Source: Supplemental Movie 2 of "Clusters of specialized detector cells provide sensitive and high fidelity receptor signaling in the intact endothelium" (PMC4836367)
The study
The authors put a miniature side-viewing gradient index (GRIN) fluorescence endoscope inside intact, pressurized (60 mmHg) carotid arteries from male Sprague-Dawley rats, and record calcium in about 200 endothelial cells at once while applying agonists.

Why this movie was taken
It belongs to the acetylcholine (ACh) concentration series. The endothelium was loaded with the calcium dye Oregon Green 488 BAPTA-1. ACh was added to the bath outside the artery; the concentration at the lumen is estimated to be about 1000-fold lower. The label gives time and bath ACh concentration, from 3 uM (first frame) to 1000 uM (last frame). The clock reads 0.0 s in the first frame and 2.4 s in the last, so it probably restarts at each concentration; intermediate steps are not known. Imaging was at 5 Hz. By analogy with a figure in the paper, green is probably momentary calcium activity over a grayscale image of the cells; the movie's own legend is not available. The endoscope field is about 0.5 mm across; the scale bar is probably 100 µm (not stated for the movie).

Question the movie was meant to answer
How does endothelial calcium activity compare, in space and time, between ACh concentrations?

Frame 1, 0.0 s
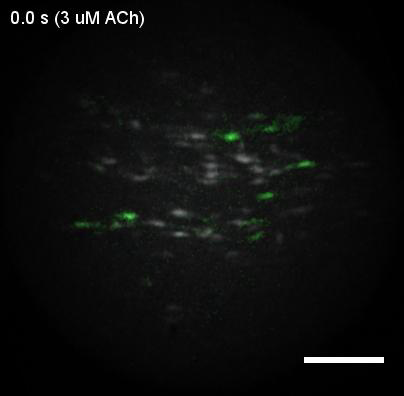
This is the inner lining of a pressurized rat carotid: a single sheet of endothelial cells, elongated along a common axis, presumably that of the artery and its blood flow. From other work, ACh binds endothelial M3 muscarinic receptors, and Gq and phospholipase C then make IP3, which opens IP3 receptors on the endoplasmic reticulum. The released calcium, sustained by entry from outside, activates eNOS and calcium-gated potassium channels, so the underlying smooth muscle relaxes. Oregon Green BAPTA-1 brightens as it binds this calcium. In this laboratory's similar movies the activity signal is the frame-to-frame rise in that brightness, laid over a summary image of every cell that responds at some point in the recording (PMC4704526). The experiment asks whether more ACh recruits more cells, drives each harder, or changes their timing.

At 3 µM in the bath, perhaps only nanomolar at the lumen, the sheet responds sparsely. Roughly ten cells or small groups carry the activity signal, scattered among cells that are silent at this instant, including a stack of adjacent cells near the centre. A few active cells are strong and others faint, so they probably differ in ACh sensitivity or are caught at different phases of separate rises. No coordinated wavefront is evident, though one frame cannot exclude spread between cells. The dim periphery, where the curved wall probably leaves focus, cannot be counted as inactive.

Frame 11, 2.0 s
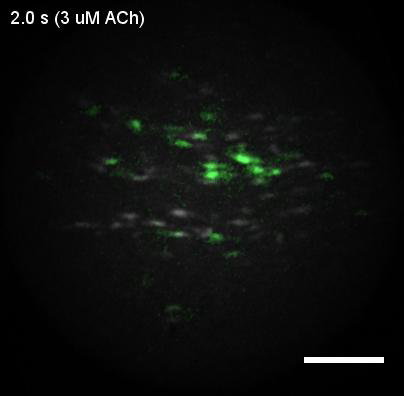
At 3 µM ACh, endothelial activity moves through neighbouring cells in sequence, so even this dose produces local waves; the single earlier frame could not show this order. In the central lane, activity starts in one cell, enters its neighbours by about 1 s and reaches the previously silent central stack at 1.4-2.0 s, roughly 120 µm in 2 s if the bar is 100 µm. A lower row lights in the opposite direction, and the cells that fired first fall silent within about a second. Opposed directions argue against one front of ACh sweeping the wall.

Faint activity often spreads across a cell before its bright spot peaks, suggesting the rise crosses thin cytoplasm before the thicker, probably nuclear region. IP3 or calcium passing through gap junctions could carry the relay, although in resistance arteries the wave passes by activating receptors on the next cell, not through gap junctions (PMC12243451). Neighbours with graded ACh sensitivity could mimic either. If the signal marks rising calcium, silence need not mean return to baseline.

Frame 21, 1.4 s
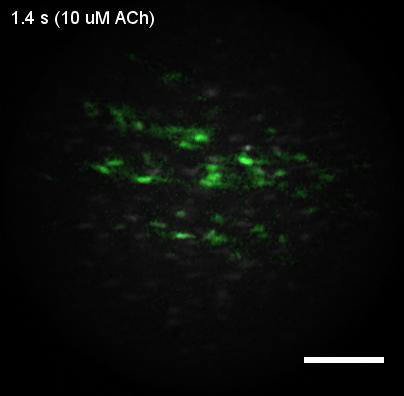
At 10 µM ACh the endothelium engages more cells at once: about 30 of the brighter cells by 1.0-1.2 s, against at most 20 at 3 µM. The sparse sheet at 0.0 s is a new clip, not cells switching off. Activity begins in the lower row, at one end of the central lane and in one upper-row cell, reaches the central stack by 0.4-0.8 s, then the rest of the upper row and the far cluster by 1.0-1.4 s as the lower row fades. Individual cells are not clearly brighter than at 3 µM, so the visible change is recruitment and timing; display scaling could hide amplitude.

Familiar cells respond, partly in the same order: the stack follows its lane neighbours, and one lower-row cell is again only brightening when the cell beside it, at its peak by 0.6 s, has almost finished. Such repeatability suggests stable differences in receptor or IP3-pathway sensitivity, or fixed coupling routes.

The stack now peaks about 1 s after the lane's starting end, half the delay at 3 µM. If the bar is 100 µm, the lane spreads at more than 100 µm/s, fast for a diffusive relay. With several separate starting sites, this strengthens the earlier alternative of graded local ACh sensitivity, though coupling may contribute.

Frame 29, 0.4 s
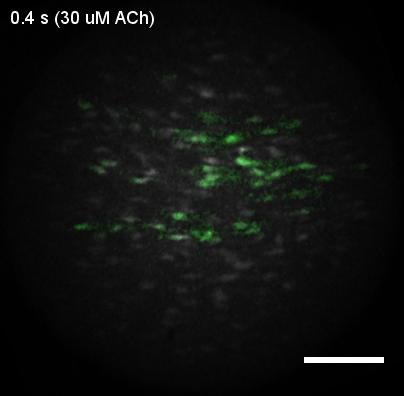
At 30 µM ACh the endothelium engages three separate rows almost together, narrowing the gaps between early and later cells. The upper row, the lower row and one end of the central lane are active by 0.2 s, and the central stack strengthens by 0.4 s. The upper row's leading cell was just as early at 10 µM; what has changed is that its neighbours and the stack follow sooner. Clip zero may not be ACh arrival, so this is not a true latency, but gaps between cells within a clip do not depend on it. Separate, near-simultaneous starts favour direct receptor activation in many cells, probably because faster IP3 production reaches the release threshold sooner.

The order is partly kept: the lane still lights toward the stack, and its far-end cells are only beginning. The lower-row cell that stayed strong through the end of the 10 µM clip, while most of the stack and upper row faded, is still largely silent, so it is probably late again.

The brighter background image is no sign of higher resting calcium. It does not change within any clip so far, so it is probably one summary image of the responding cells, scaled separately for each dose.

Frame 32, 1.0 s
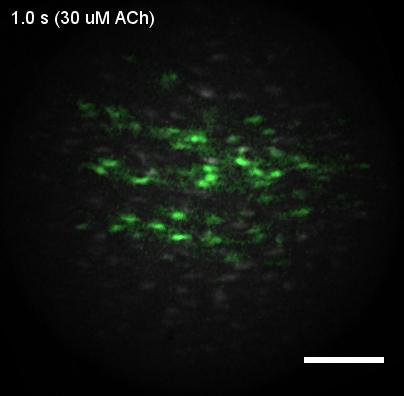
At 30 µM ACh the endothelium passes activity on to later-responding cells while many early responders are still active, so more of the sheet signals at once. In the central lane the stack reaches strong activity and the far-end cells, only starting at 0.4 s, are clearly engaged by 1.0 s, while cells at the starting end fade. The upper row shifts the same way: its brightest early cell declines, its neighbour strengthens, and cells further along join by 0.8-1.0 s. The lower row instead fades at both ends as its middle cells intensify, so again no single front crosses the wall.

The late lower-row cell now lights strongly only about 0.2 s behind the cell beside it, which it trailed by more than a second at 10 µM. It keeps its place in the order, but the higher dose has nearly closed the gap, as expected if IP3 builds up faster. The stack again changes from diffuse to compact bright spots, consistent with calcium reaching thicker, perhaps nuclear, regions later.

Fading within 0.6 s probably means that the rapid IP3-driven rise has ended, perhaps through calcium inhibition of IP3 receptors, rather than that calcium has been cleared.

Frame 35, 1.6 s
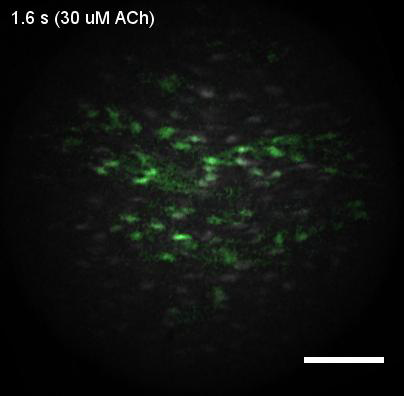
At 30 µM ACh the endothelium shifts activity from early responders to cells beside them that had been silent. As the central stack fades, an inactive cell at its edge becomes strong by 1.4-1.6 s. The same exchange occurs between touching cells in the far cluster, and near the lane's starting end a quiet cell joins its active neighbour. Silence next to an active cell was therefore delay, not inability to respond. Passage of a signal between cells could cause such lags, but so could graded ACh sensitivity.

Diffuse activity now crosses the cells between the far cluster and the stack, while faint patches appear in the dim periphery, confirming that some cells there respond.

The late lower-row cell stays strong from 1.0 to 1.6 s as neighbours fade, mainly because it peaked slightly later; its signal lasts about a second, like theirs, so longer release is not shown. The faded stack has probably stopped gaining calcium, but the background image is fixed within a clip and cannot tell whether its calcium remains high or has begun to fall.

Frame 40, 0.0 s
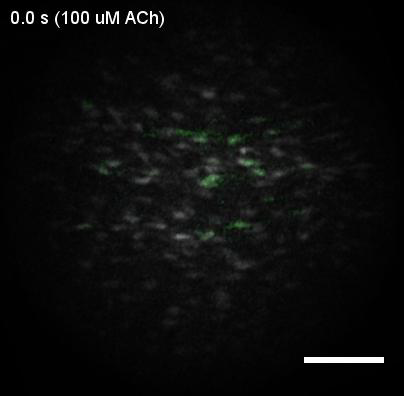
At 30 µM ACh the endothelium ends its main round of activity with a few late responders. Most of the lane, far cluster and lower row fade between 1.6 and 2.4 s, while a silent cell just above the upper row lights only at 2.2 s and is still brightening as the clip ends, about as late as at 10 µM. Two peripheral cells strengthen by about 2.0 s. Recruitment is therefore staggered over roughly 2 s, probably reflecting graded receptor or IP3-pathway sensitivity. Diffuse activity beside the stack condenses toward one compact cell body by 2.2 s, compatible with the cytoplasm-then-nuclear-region reading.

The late lower-row cell fades by about 2.0 s, only slightly after its neighbours.

The 100 µM clip then starts about as sparsely as the 10 µM clip did, with a few clear and several faint cells. The stack already takes part, however: at 30 µM and below it was silent or nearly so at clip zero, when the upper and lower rows had begun. This could mean that higher ACh brings the stack forward, or that the clip starts slightly later in the response.

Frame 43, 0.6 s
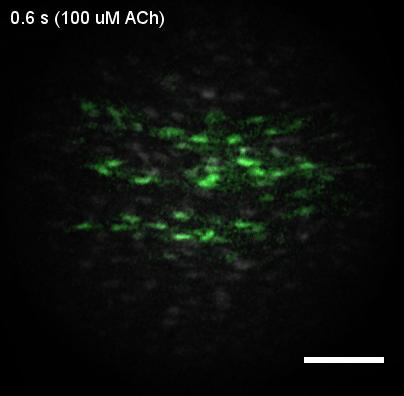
At 100 µM ACh the endothelium drives many cells into activity almost together: about 50 of the brighter cells are active by 0.6 s, against fewer than 40 at 30 µM, spread over all three rows. Early responders are still strengthening, so their activity overlaps that of newcomers. Strong receptor drive probably raises IP3 quickly in most cells, bringing even less sensitive ones to the release threshold. The late lower-row cell now rises together with the cell beside it, which it trailed by more than a second at 10 µM and by about 0.2 s at 30 µM, a comparison that uncertain clip zeros cannot affect.

The lower row fills inward from cells toward both ends, and two stack members were already active alongside the lane's starting end, so the stack no longer lags the lane. This weakens a strict relay and favours parallel activation with graded sensitivity; coupling may still help. The other stack members follow, the last still weak at 0.6 s, and several cells of the background image stay silent, so heterogeneity persists.

In the upper row, thin streaks become compact bright bodies, again fitting a cytoplasm-then-nuclear-region rise.

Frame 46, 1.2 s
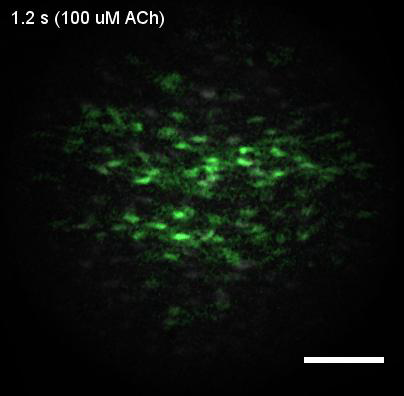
At 100 µM ACh the endothelium brings in most of its remaining visible cells while its first responders start to fade, so even strong stimulation leaves the cells staggered. About 70 of the brighter cells are active together by 1.2 s, against fewer than 50 at any moment at 30 µM. Several cells that were silent or weak at 0.6 s, including one beside the lane's starting end and others above the upper row, are active by 1.0-1.2 s. Silence was again mostly delay, although a few cells still do not respond. Within the stack, the members that led fade as the cells touching them strengthen, a lag that graded sensitivity or coupling between cells could explain.

Diffuse activity now fills much of the tissue between rows, probably thin cytoplasm of many cells rising together. Patches on both flanks appear by 0.8-1.0 s, but out-of-focus cells may simply cross detection late.

Early upper- and lower-row responders fade within about 0.4 s, probably because their calcium has stopped rising. Higher ACh thus increases recruitment and overlap. Each cell's signal lasts about 0.9 s at every dose so far, a width that smoothing of the recording may set, so the length of release cannot be compared.

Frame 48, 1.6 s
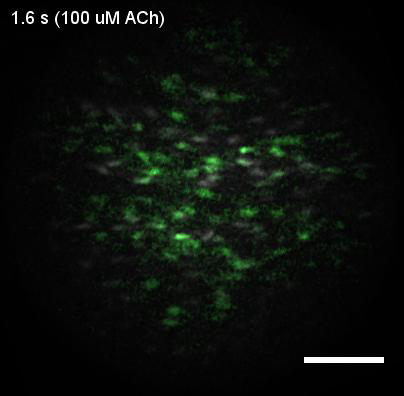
At 100 µM ACh the endothelium passes its peak of shared activity, as most early responders fade and the remaining signal shifts to late cells. Several upper-row, far-cluster and lane-starting-end cells lose activity by 1.6 s, so their calcium is probably no longer rising; whether it stays high cannot be seen. Meanwhile cells on both flanks become clearer. A cell below the lower row, only faint at 1.2 s, now responds clearly, so some apparent non-responders were only slower.

The flank cells could be less sensitive, reached later by ACh or coupled signals, or detected late because they are out of focus.

Beside the stack, whose nearest members are fading, diffuse activity again condenses into a compact cell body. This cell peaks about 0.8 s after the leading stack members, whereas at 30 µM it was still brightening more than a second after them, so its delay has shrunk whatever the clip alignment. Elsewhere, one of two neighbouring far-cluster cells fades while the other stays strong, as at 30 µM, so neighbours keep their own timing. Store release and IP3-receptor inactivation probably run on each cell's own schedule.

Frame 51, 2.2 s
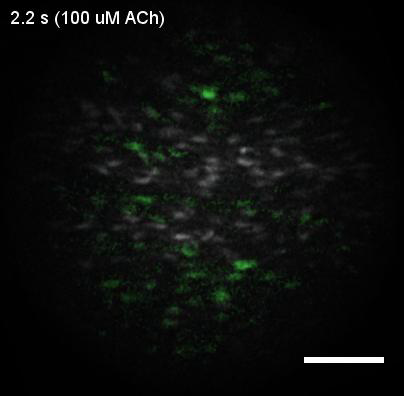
At 100 µM ACh the central endothelium finishes its first calcium rise while cells on both flanks are still rising. The stack and most of the lane fall silent between 1.6 and 2.2 s, so their IP3-driven release has probably become refractory or reached a plateau. The early responders do not visibly fire again, but in similar arteries oscillations at this dose come only about every 4 s (PMC5345132), so the clip is too short to show whether they would. Above the upper row a cell builds to its strongest by 2.2 s, having begun by about 1.6 s. It trails the rows by roughly 1.4 s; at 30 µM it was at least 1.7 s behind and still brightening at the end. Below the lower row two cells strengthen and others join faintly.

Poor focus could delay when flank cells are detected, but would not make them strengthen as the centre fades. This favours lower sensitivity, later ACh arrival or outward coupling.

Beside the lower row, diffuse activity becomes a ring around a quieter centre by 1.8 s, then shrinks to a patch near one edge of the ring by 2.2 s. A rise sweeping across one cell, or from one cell to the next, fits this as well as cytoplasm rising before the nuclear region.

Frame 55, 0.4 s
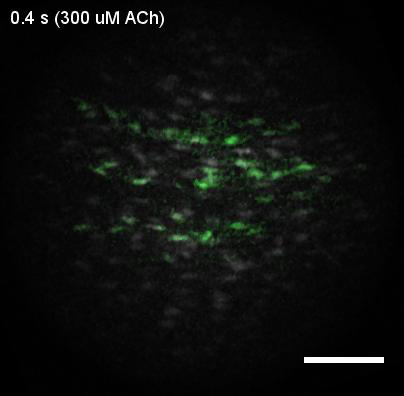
At 300 µM ACh the endothelium starts another near-synchronous response, so the central cells silent at the end of the 100 µM clip were not permanently exhausted. Their stores and IP3 receptors probably recovered between doses; in this laboratory's protocol ACh is washed out and the artery rests for 20 minutes before the next dose (PMC5345132). The 100 µM clip ends with several flank cells still active; the flanks' silence now reflects the new clip, not a sudden shutoff.

Only a handful of cells lead at 0.0 s: one upper-row cell, one stack member, the lane's starting end and a few lower-row cells. By 0.2 s all three rows are engaged, and by 0.4 s activity fills them while the flanks stay quiet. The stack member leads before the lane's activity reaches it, and its touching neighbours follow, so the centre again has its own starting site. This fits parallel receptor activation with graded sensitivity, plus possible local coupling.

Every clip since 10 µM has opened with only a few active cells, slightly fewer here than at 100 µM. Such small differences at clip zero probably reflect clip alignment and cannot be taken as a dose effect.

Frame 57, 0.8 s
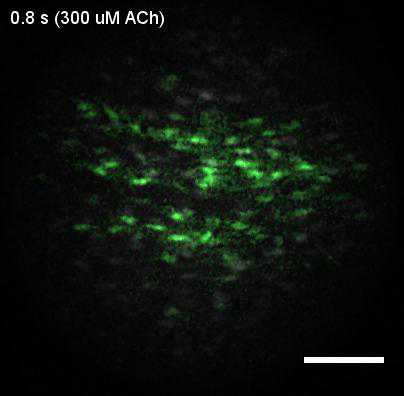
At 300 µM ACh the endothelium brings flank cells in while the central rows are still strengthening, so more of the sheet rises together. A cell well beyond the upper row begins at 0.6 s and is clear by 0.8 s, about 0.3 s behind the rows. That short lag is not new: the same cell followed the rows by 0.2-0.5 s from 3 to 100 µM, so lying on the flank does not by itself make a cell slow. The two cells between it and the upper row, which include the cell that trailed the rows by at least 1.4 s from 10 to 100 µM, are still silent. A nearer pair being slower than a farther cell argues against ACh or a coupled signal simply spreading outward.

Cells below the lower row and around the lane's starting end join too, sooner after the rows than at 100 µM. Steeper IP3 production, or threshold ACh reaching them sooner, would compress the spread.

The first cells are already passing their peak: the upper-row leader fades as its neighbour strengthens, and the stack's leader levels off as the members touching it intensify. Recruitment and overlap therefore change most.

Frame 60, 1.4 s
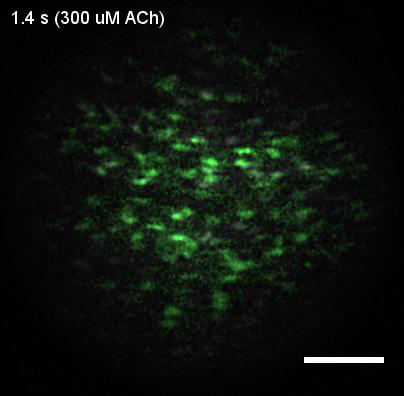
At 300 µM ACh the endothelium recruits both flanks while many central cells are still active, so early and late cells overlap more than at 100 µM: about 80 of the brighter cells are active together at 1.2-1.4 s, against about 70 at most. Cells below the lower row strengthen by 1.2-1.4 s, and faint patches appear far beyond the upper row. The two cells above the upper row, silent at 0.8 s, now begin to respond, the larger of them about 0.3 s sooner after the rows than at 100 µM. The cell farther out preceded them by about 0.7 s, which argues against a uniform outward front and favours differences in each cell's sensitivity.

Early responders are meanwhile finishing their rise: one lower-row cell, one upper-row cell and several lane cells fade. Within the stack, one end fades as the opposite end strengthens, again fitting either coupling or graded sensitivity.

Beside the lower row, diffuse activity is by 1.4 s drawn into a broad, uneven ring, resembling that at 1.8 s under 100 µM.

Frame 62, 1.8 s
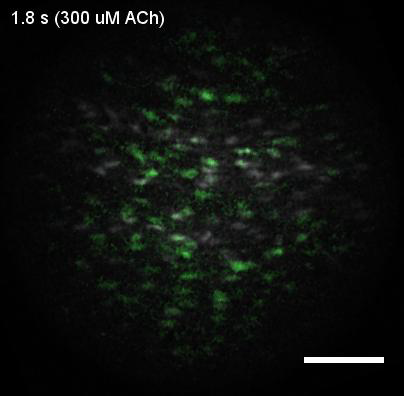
At 300 µM ACh the endothelium passes its peak of shared activity, as most central cells end their first rise while slower flank cells finish theirs or begin. Between 1.4 and 1.8 s, much of the upper row, the far cluster and most of the stack fade; only the stack's top member stays clearly active. Their calcium has probably stopped rising, without necessarily falling yet.

The two slow cells above the upper row are now strong, and a silent cell beside them joins, while the cell farther out that preceded them fades. The larger slow cell trails the rows by about 1.0 s, against 1.4 s at 100 µM and longer at 30 µM. Beyond the lower row, an early pair also fades as fainter cells around it appear. Each flank is thus staggered internally, further favouring individual sensitivity or local coupling over one outward front.

Beside the lower row, the ring shrinks to a patch near the same edge as at 100 µM, so activity ends at one side of the ring instead of filling its centre last. Beside the stack, a cell body condenses at 1.6-1.8 s, no earlier on the clock than at 100 µM if it is the same cell. Its delay may be near a minimum.

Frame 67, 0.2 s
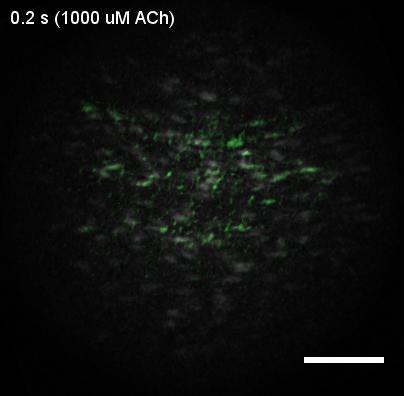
At 300 µM ACh the endothelium finishes its first round of rises, and a new response is already under way as the 1000 µM clip opens. By 2.2 s the stack and most of the lane are silent. By 2.4 s only scattered late cells remain, including the larger slow cell above the upper row, clearly active since 1.8 s. IP3-driven release has probably become self-limiting in most cells. No second firing is obvious, but the clip is shorter than the roughly 4 s between oscillations in similar arteries (PMC5345132), so none need be expected.

At 1000 µM, cells in all three rows, including lane cells on both sides of the stack, are active at 0.0 s and mostly strengthen by 0.2 s. Near-simultaneous starts again favour parallel receptor activation, though clip alignment prevents a true latency. The flanks are still quiet, so graded timing probably persists even here.

Fine specks, smaller than cells, also appear around the stack and between rows. Similar streaks and specks open another recording in this series, before most of its cells respond, so slight wall movement is the likeliest source and they should not be counted as calcium release.

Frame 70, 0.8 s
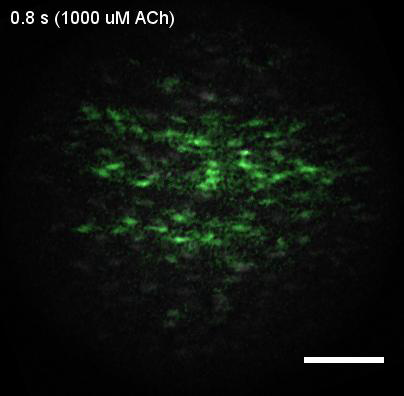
At 1000 µM ACh the endothelium carries nearly all its central cells into activity together. All three rows strengthen from 0.2 to 0.8 s, with few early responders fading. The stack's members now rise almost as a block, within about 0.2 s of each other, without the clear single leader that spread them over about 0.7 s at 300 µM. High IP3 production probably brings cells of differing sensitivity to threshold at similar times, although active cells on both sides could also feed the stack.

The sheet is still ordered: the cell well beyond the upper row begins only at 0.6 s, the two slow cells between it and the row stay silent, and cells far out on both flanks join only faintly by 0.8 s. The far cell's lag of about 0.2 s is much what it has been at every dose, so it probably reflects a fixed difference that more ACh does not remove.

The upper-row leader dims as its neighbour strengthens, so rises remain brief. One distinct speck beside the stack vanishes without becoming a cell-wide rise, as expected if specks come from movement.

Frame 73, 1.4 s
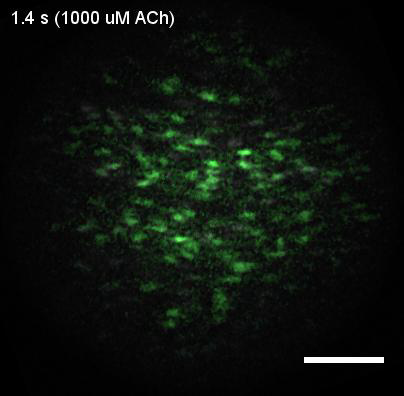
At 1000 µM ACh the endothelium brings its slowest cells in while the central response is still running, so responses overlap across the sheet. The two cells above the upper row begin at about 1.0 s and are clear by 1.4 s. They follow the cell farther out by about 0.4 s, against 0.7 s at 300 µM, a comparison that does not depend on clip alignment. The larger one now trails the rows by about 0.7 s, down from 1.0 s at 300 µM and 1.4 s at 100 µM, so these less sensitive cells still speed up at the highest dose, probably as IP3 rises faster. Cells below the lower row strengthen too, and faint cells join on both flanks. The number active together, about 80 of the brighter cells, is no higher than at 300 µM, so recruitment appears to have reached its limit.

Early responders meanwhile fade at the ends of all three rows. The stack holds together until 1.2 s, then dims unevenly, so near-synchronous onset does not impose synchronous termination. Each cell's store release and IP3-receptor inactivation probably set its own ending. Diffuse signal again resolves into compact bodies, and diffuse activity gathers beside the lower row by 1.4 s.

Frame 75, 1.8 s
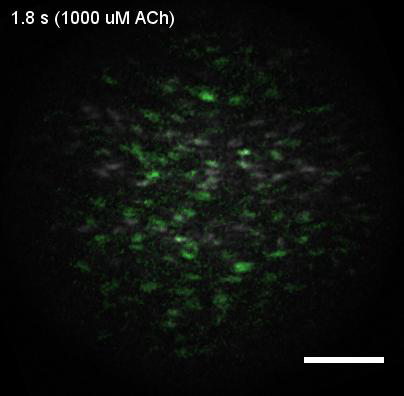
At 1000 µM ACh the endothelium passes its peak of shared activity, as most central cells end their first rise within about 0.4 s. Much of the upper row, the lane's far side and most of the stack lose the activity signal, so the rapid rise has stopped without showing that calcium is cleared. The stack's top member again outlasts most others, as at 300 µM, suggesting a reproducible cell-specific timing, probably set by store release and IP3-receptor inactivation.

Slower cells still finish late. The larger slow cell above the upper row stays strong while the cell farther out fades, and below the lower row an early pair dims as faint cells appear around it.

The cell body beside the stack condenses at 1.6-1.8 s, no earlier than at 100 or 300 µM. Beside the lower row the ring is open at 1.8 s but already brightest at the edge where the signal gathered at 100 and 300 µM. Intracellular spread thus shows no clear further acceleration, although clip alignment limits this comparison.

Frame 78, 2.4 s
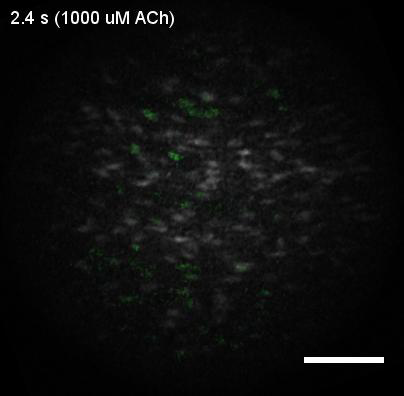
At 1000 µM ACh the endothelium ends its first rise largely as a population, because cells that started close together also finish close together. Most remaining activity fades between 1.8 and 2.2 s, including the stack's top member. By 2.4 s a few late cells remain: one near the lane is strong around 2.2 s, and patches strengthen between the upper row and the larger slow cell as that cell fades. No early responder clearly refires, but the clip is too short to tell self-limiting release from the first cycle of a slow oscillation. Whether calcium stays raised cannot be read either, because the background image is fixed within each clip.

The larger slow cell, still active at the end of the 300 µM clip, is now finished: it started and ended earlier. Across the series, ACh thus mainly increases recruitment and overlap, with little further change in either from 300 to 1000 µM; amplitude remains untested.

The ring beside the lower row fades last near the same edge as at 100 and 300 µM, so at all three doses this response ends off to one side, and a delayed rise in a central nucleus is not supported there.

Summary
The carotid endothelium responds to ACh as a sheet of cells with different sensitivities. From other work, M3 receptors drive IP3 production and calcium release, which relaxes the underlying smooth muscle. At 3 µM, about ten cells or groups are active at 0.0 s, and activity moves through neighbours in sequence, reaching the central stack at 1.4-2.0 s. At 10 µM more cells join by 1.4 s. At 30 µM three rows start almost together (0.2-0.4 s), and late cells follow until at least 2.2 s. At 100 µM activity spreads widely by 1.2 s, then persists on the flanks at 2.2 s while the centre is silent. At 300 and 1000 µM, central and flank responses overlap more; by 2.4 s at 1000 µM few cells remain active. The signal is probably the rate of calcium rise over a fixed image of responding cells (as in PMC4704526), so fading means the rise has ended, and its width of about 0.9 s at every dose may be set by smoothing. Central cells respond again at the next dose. Many separate starting sites favour parallel receptor activation with graded sensitivity; signalling between cells may contribute.

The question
Largely answered for recruitment and timing. Of about 110 brighter cells, roughly 40, 60, 70 and 100 respond at 3, 10, 30 and 100 µM, with little change at 300 and 1000 µM; at most 20, 30, 46, 69, 83 and 81 are active together. In space, activity extends from scattered cells to the rows and then the flanks. In time, cells converge: among those responding at every dose, the spread of peak times (standard deviation) falls from 0.75 s at 3 µM to 0.3 s at 30 µM and below 0.2 s from 100 µM. The stack peaks 2 s after the lane's starting end at 3 µM, 1 s at 10 µM and within 0.2 s from 30 µM. The larger slow cell above the upper row still trails the rows by at least 1.7 s (30 µM), then 1.4, 1.0 and 0.7 s (1000 µM). True latency, amplitude and sustained calcium remain unresolved: clip alignment and display scaling are unknown, and 2.4 s per dose cuts off late cells and any oscillation. In the same preparation, other work finds that amplitude also rises with dose (PMC5345132). The dim periphery limits cell counts.

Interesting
1. Cells largely keep their place in the order: peak-time ranks correlate at 0.66-0.93 between doses from 10 to 1000 µM. Some lags shrink with dose, but a cell well beyond the upper row follows the rows by only 0.2-0.5 s at every dose, ahead of slower cells nearer the row. This could reflect stable differences in M3 receptors or IP3 signalling. Fairly sure of the order, not its cause. Repeat doses in random order, uncage IP3 uniformly, then map receptors in the same cells.

2. Touching cells in the stack respond in sequence over more than a second at 3 µM but within about 0.2 s at 1000 µM. Signalling between cells might matter most when stimulation is weak. Low confidence, since graded sensitivity predicts the same. Stimulate one cell locally and block its neighbours' receptors: in resistance arteries waves pass by receptor activation, not gap junctions (PMC12243451), and common gap-junction blockers themselves reduce IP3-evoked release (PMC9328419).

3. Diffuse activity often precedes a compact body, by about 0.1-0.2 s on average at 3-10 µM and less at higher doses. Calcium may reach the nuclear region after the cytoplasm, but cell thickness or neighbouring cells could mislead, and a ring beside the lower row ends at one edge, not its centre, at 100-1000 µM. Low confidence. Use a nuclear stain with faster, higher-resolution ratiometric imaging.

